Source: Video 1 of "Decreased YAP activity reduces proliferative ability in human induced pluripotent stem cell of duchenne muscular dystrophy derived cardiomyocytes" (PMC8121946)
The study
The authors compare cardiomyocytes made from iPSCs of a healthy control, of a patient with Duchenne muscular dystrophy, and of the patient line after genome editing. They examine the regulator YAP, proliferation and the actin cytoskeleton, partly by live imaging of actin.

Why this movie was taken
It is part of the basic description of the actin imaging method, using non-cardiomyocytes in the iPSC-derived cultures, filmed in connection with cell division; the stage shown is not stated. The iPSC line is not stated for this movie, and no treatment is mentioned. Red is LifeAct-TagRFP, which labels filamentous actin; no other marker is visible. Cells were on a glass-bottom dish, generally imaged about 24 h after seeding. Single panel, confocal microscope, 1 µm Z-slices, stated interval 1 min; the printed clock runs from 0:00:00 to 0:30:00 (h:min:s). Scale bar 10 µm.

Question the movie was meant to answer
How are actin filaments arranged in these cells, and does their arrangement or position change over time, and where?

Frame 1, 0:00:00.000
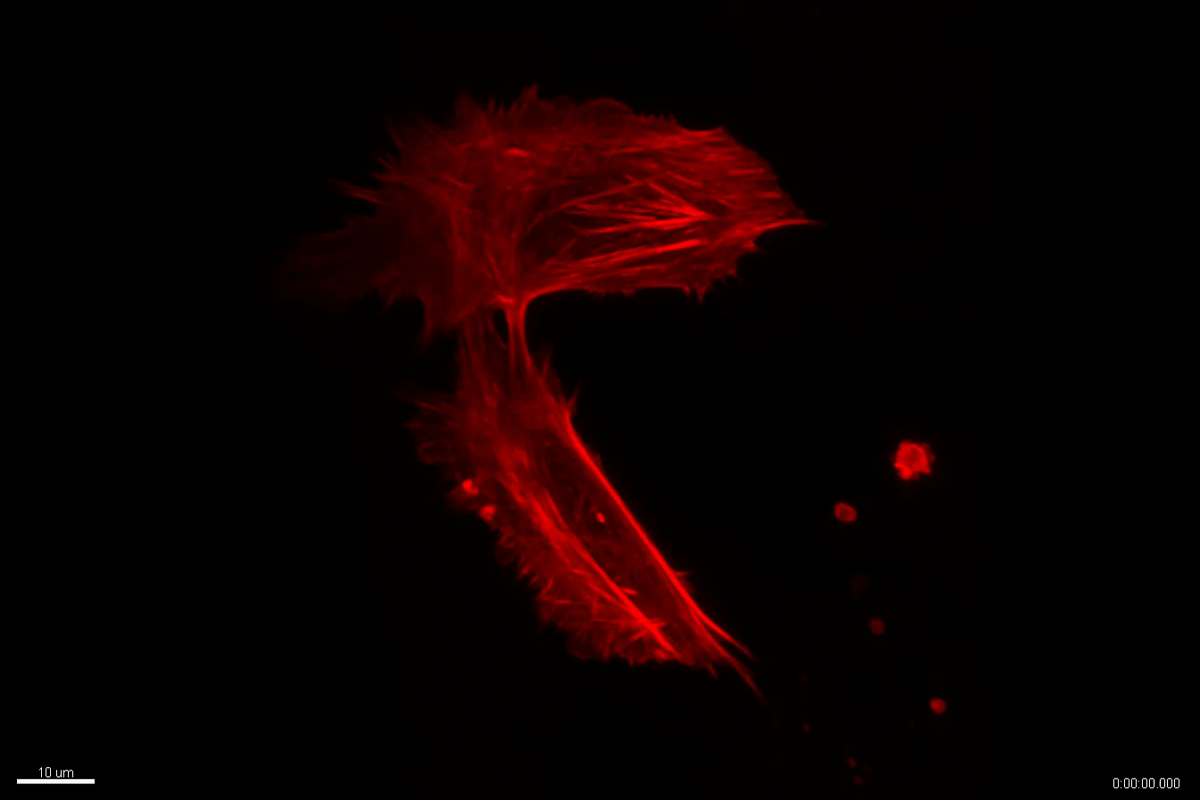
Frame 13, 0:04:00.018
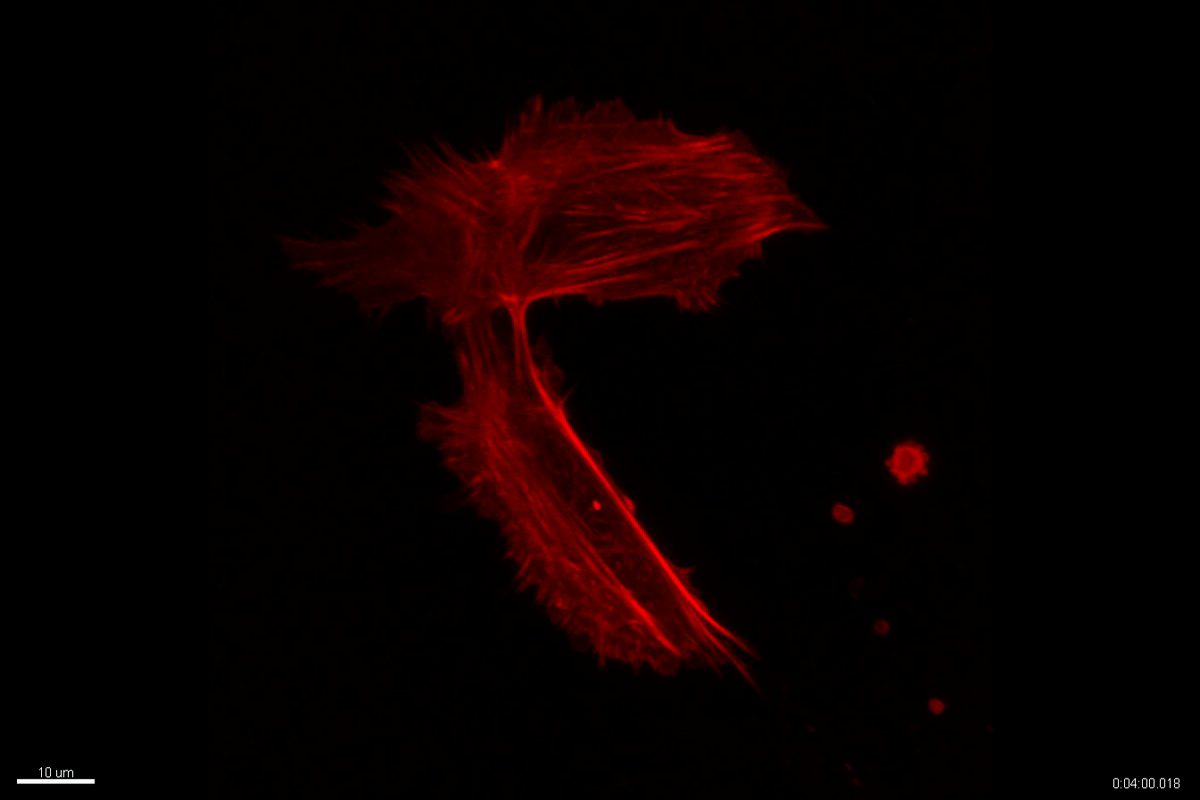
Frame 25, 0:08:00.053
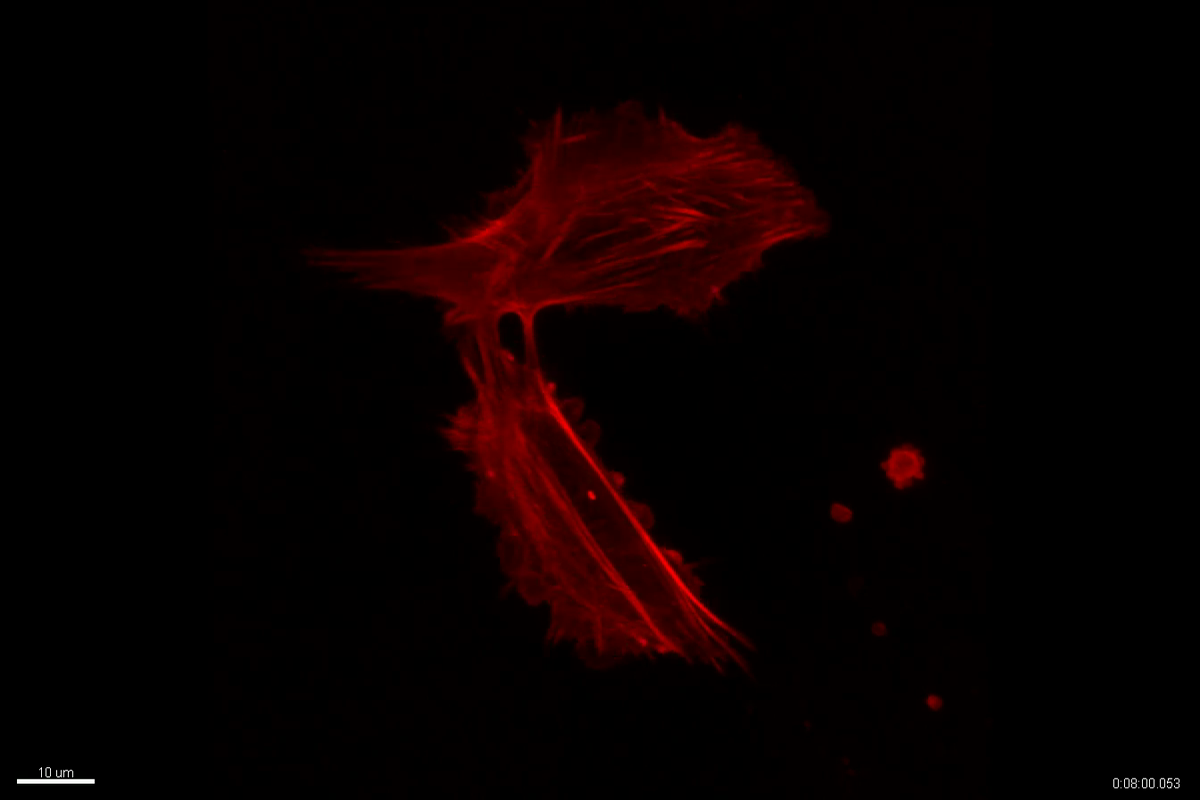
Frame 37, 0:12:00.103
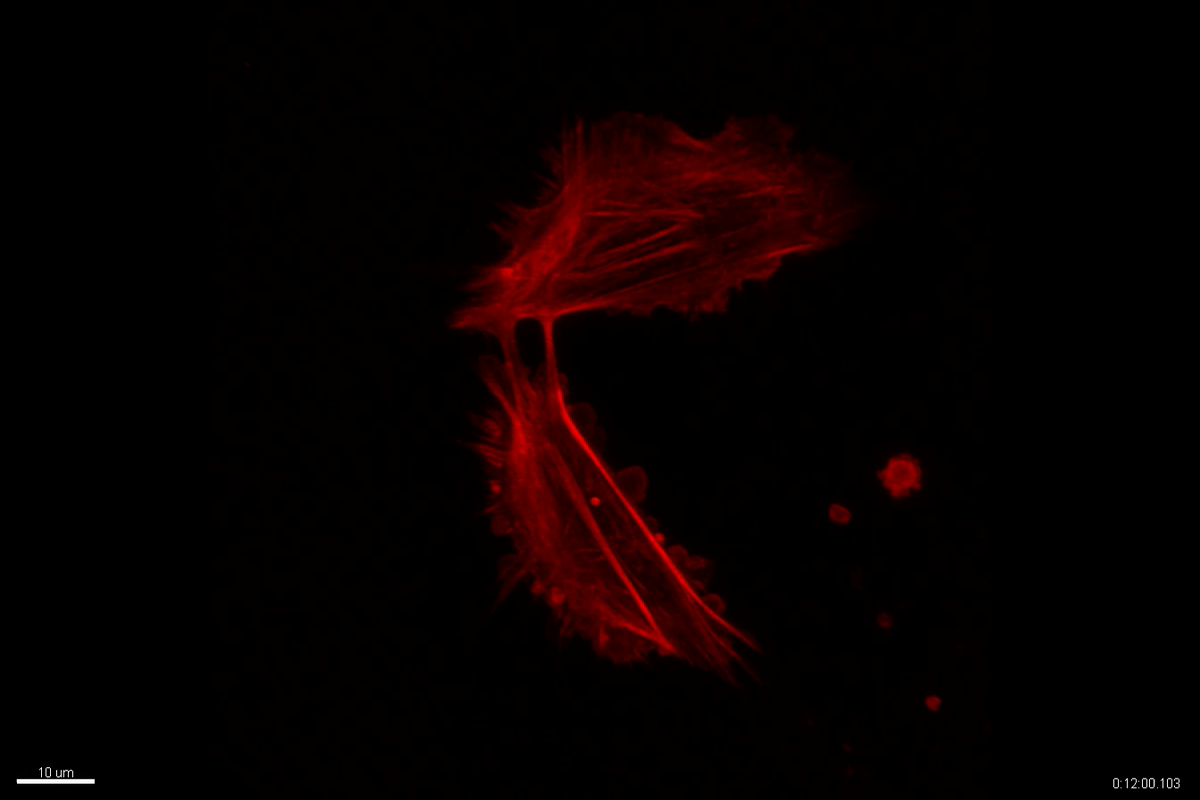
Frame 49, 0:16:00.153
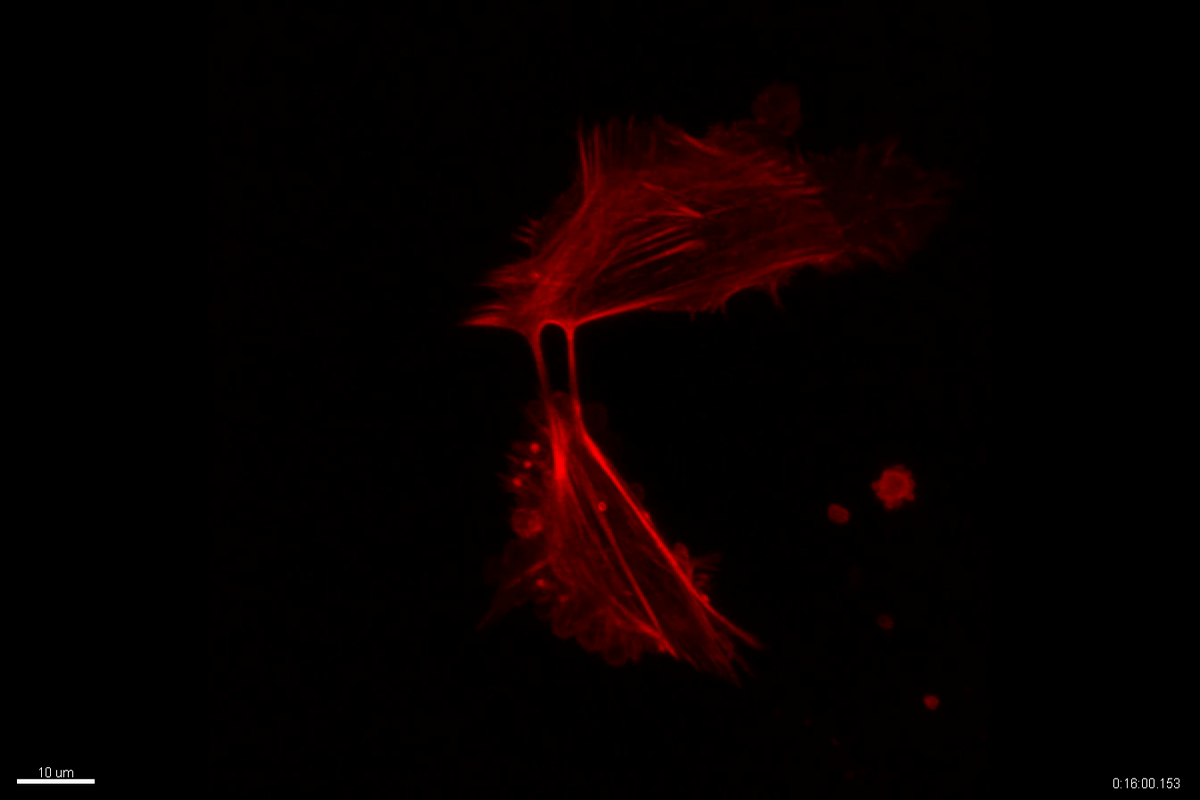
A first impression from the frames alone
The separation could be one cell, or two incompletely divided sisters, torn apart by traction without a contractile ring. Frames: at 0 min both bodies are fully spread. A smooth edge runs without a visible break from the upper body through the neck into the lower cell's cable, and no bright transverse junction line, midbody or ring crosses the strands. A slit in the neck enlarges into an actin-rimmed hole, the neck thins strand by strand, and both last strands part between 16 and 17 min while the upper body advances away. Each body keeps an actin-poor oval that may hold a nucleus. Known: in some adherent cells, opposing traction can split an incompletely divided or multinucleate cell without ring constriction. Inference: the neck may have been continuous cytoplasm, which would make this a ring-free way to finish or replace cytokinesis and would matter in a study of proliferation. Two neighbours losing a contact explain the actin images equally well, because no membrane, junction or nuclear marker is present.

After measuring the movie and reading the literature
Two joined cells pull apart without visible ring
In one filmed event, two spread cell bodies joined by a broad actin-striped neck drift apart until two last strands break within the same minute, but an actin label alone cannot say whether one cell was torn in two or two touching cells let go.

The deciding tests are missing: no membrane, junction, nuclear or cytoplasmic marker, and no history before the film. This is one event (1 of 1 pair), and none of five other movies sampled starts with a joined pair.

What happens. Two flattened bodies full of stress fibres are joined by a neck 9-10 µm wide, striped lengthwise with actin. A slit beside the right-hand strand grows from 4 to 24 µm² in 15 minutes, while the neck's filled width falls, with one reversal, to 2.5 µm. The upper body withdraws its left lamella and extends a thin one on the right. Both last strands are there at 16 min and gone at 17 min. The gap is then 18.8 µm, and the upper body's tail is pulled in over the next two minutes. Repeated frames and bleaching do not explain this.

What the first reader had right and wrong. The hole, thinning, break and absence of a visible ring stand. Peaks on the right strand stay within 1.15 times their surroundings, but no known midbody was available to prove the test. 'No transverse line' is unsafe: a faint ridge crosses the right half of the lower neck at 6 of 9 time points. It is absent at three, has no control column, and may partly be a compression-block edge. The outermost left strand ends freely by 7 min and remains a spike on the lower body, as if it let go near the upper body's edge.

What it means. I lean towards two spread cells losing a stretched contact (45%). Against this, the right edge runs smoothly between the bodies and their brightness is similar. Tearing of shared cytoplasm remains a serious rival (30%). Conventional late cytokinesis (20%) is less likely because the neck is several times wider than the 1.5-2 µm at which an intercellular bridge starts, although an earlier ring may have preceded the film. Traction was not measured.

In print. Supplemental Figure VII shows this event as 'during cell division', with no stage or marker given. Ring-free splitting by migration is known in human cells, and abrupt retraction after actin coupling across a contact is known in fly cells. Only the cell type and the two-strand opening would be new.

Value. The useful point is caution: the example called division is not shown by its marker to be one. Nuclear and membrane markers, or a photoactivated dye, would settle it.

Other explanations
1. Tearing of continuous cytoplasm (binucleate cell, or sisters that failed to divide): about 30%. For: broad striped neck, smooth right edge, no bulge found, bodies moving apart, similar mean brightness. Against: strand released near an edge, possible transverse line. Untested: shared cytoplasm, nuclei.
2. Late stage of ordinary cytokinesis, as the authors' 'during cell division' implies: about 20%. For: authors' label; the lower body blebs; similar brightness fits sisters; a ring phase before filming cannot be excluded. Against: the neck is 9-10 µm wide with several strands and a hole, while an intercellular bridge starts at about 1.5-2 µm (PMC9730121); no midbody-like bulge, in a test without positive control.
3. Display, focus or splicing artefact: under 5%. Repeated copies are understood, retraction continues for minutes and the debris stays nearly in place.
Brightness does not decide: integrated signal differs about 1.4-fold between the bodies at 17 min and 1.9-fold between the two cells of Video 3, which is only one pair, of different cell types.

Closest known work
Nearest opened: PMC9730121, a review on the mechanics of abscission. It describes migration-driven cytofission in human HT1080 and RPE1 cells with a compromised ring, and binucleate mammalian cells splitting in G1 after failed cytokinesis without midbody markers. Same: adherent cells, bodies moving apart, no visible ring. Different: those cases had known history or markers. Left as new if the tearing reading were true: only the cell type (iPSC-derived non-cardiomyocyte) and the neck opening by a hole into two strands.
PMC4398973 (opened): colliding Drosophila hemocytes couple their actin, build tension and retract abruptly at separation. Same: actin linked across a contact, sudden release. Different: fly cells, known to be separate.
PMC3740861 (Choudhary 2013, interphase cytofission; tried, not in the open collection): known only through the review.
PMC3343096 (search abstract only): a model in which traction-mediated forces suffice to start furrow ingression.

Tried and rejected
Bulge on the right strand: none above 1.15 times local level, no positive control. Transverse line: 6 of 9 time points, no control column, possible compression edge; kept only as weak evidence. Brightness match as proof of one cell or sisters: not decisive. Bleaching or display as cause of the break: rejected. Repeat in other movies: 0 of 5, none starting with a joined pair. Eight division-related searches; no iPSC-specific search was made.

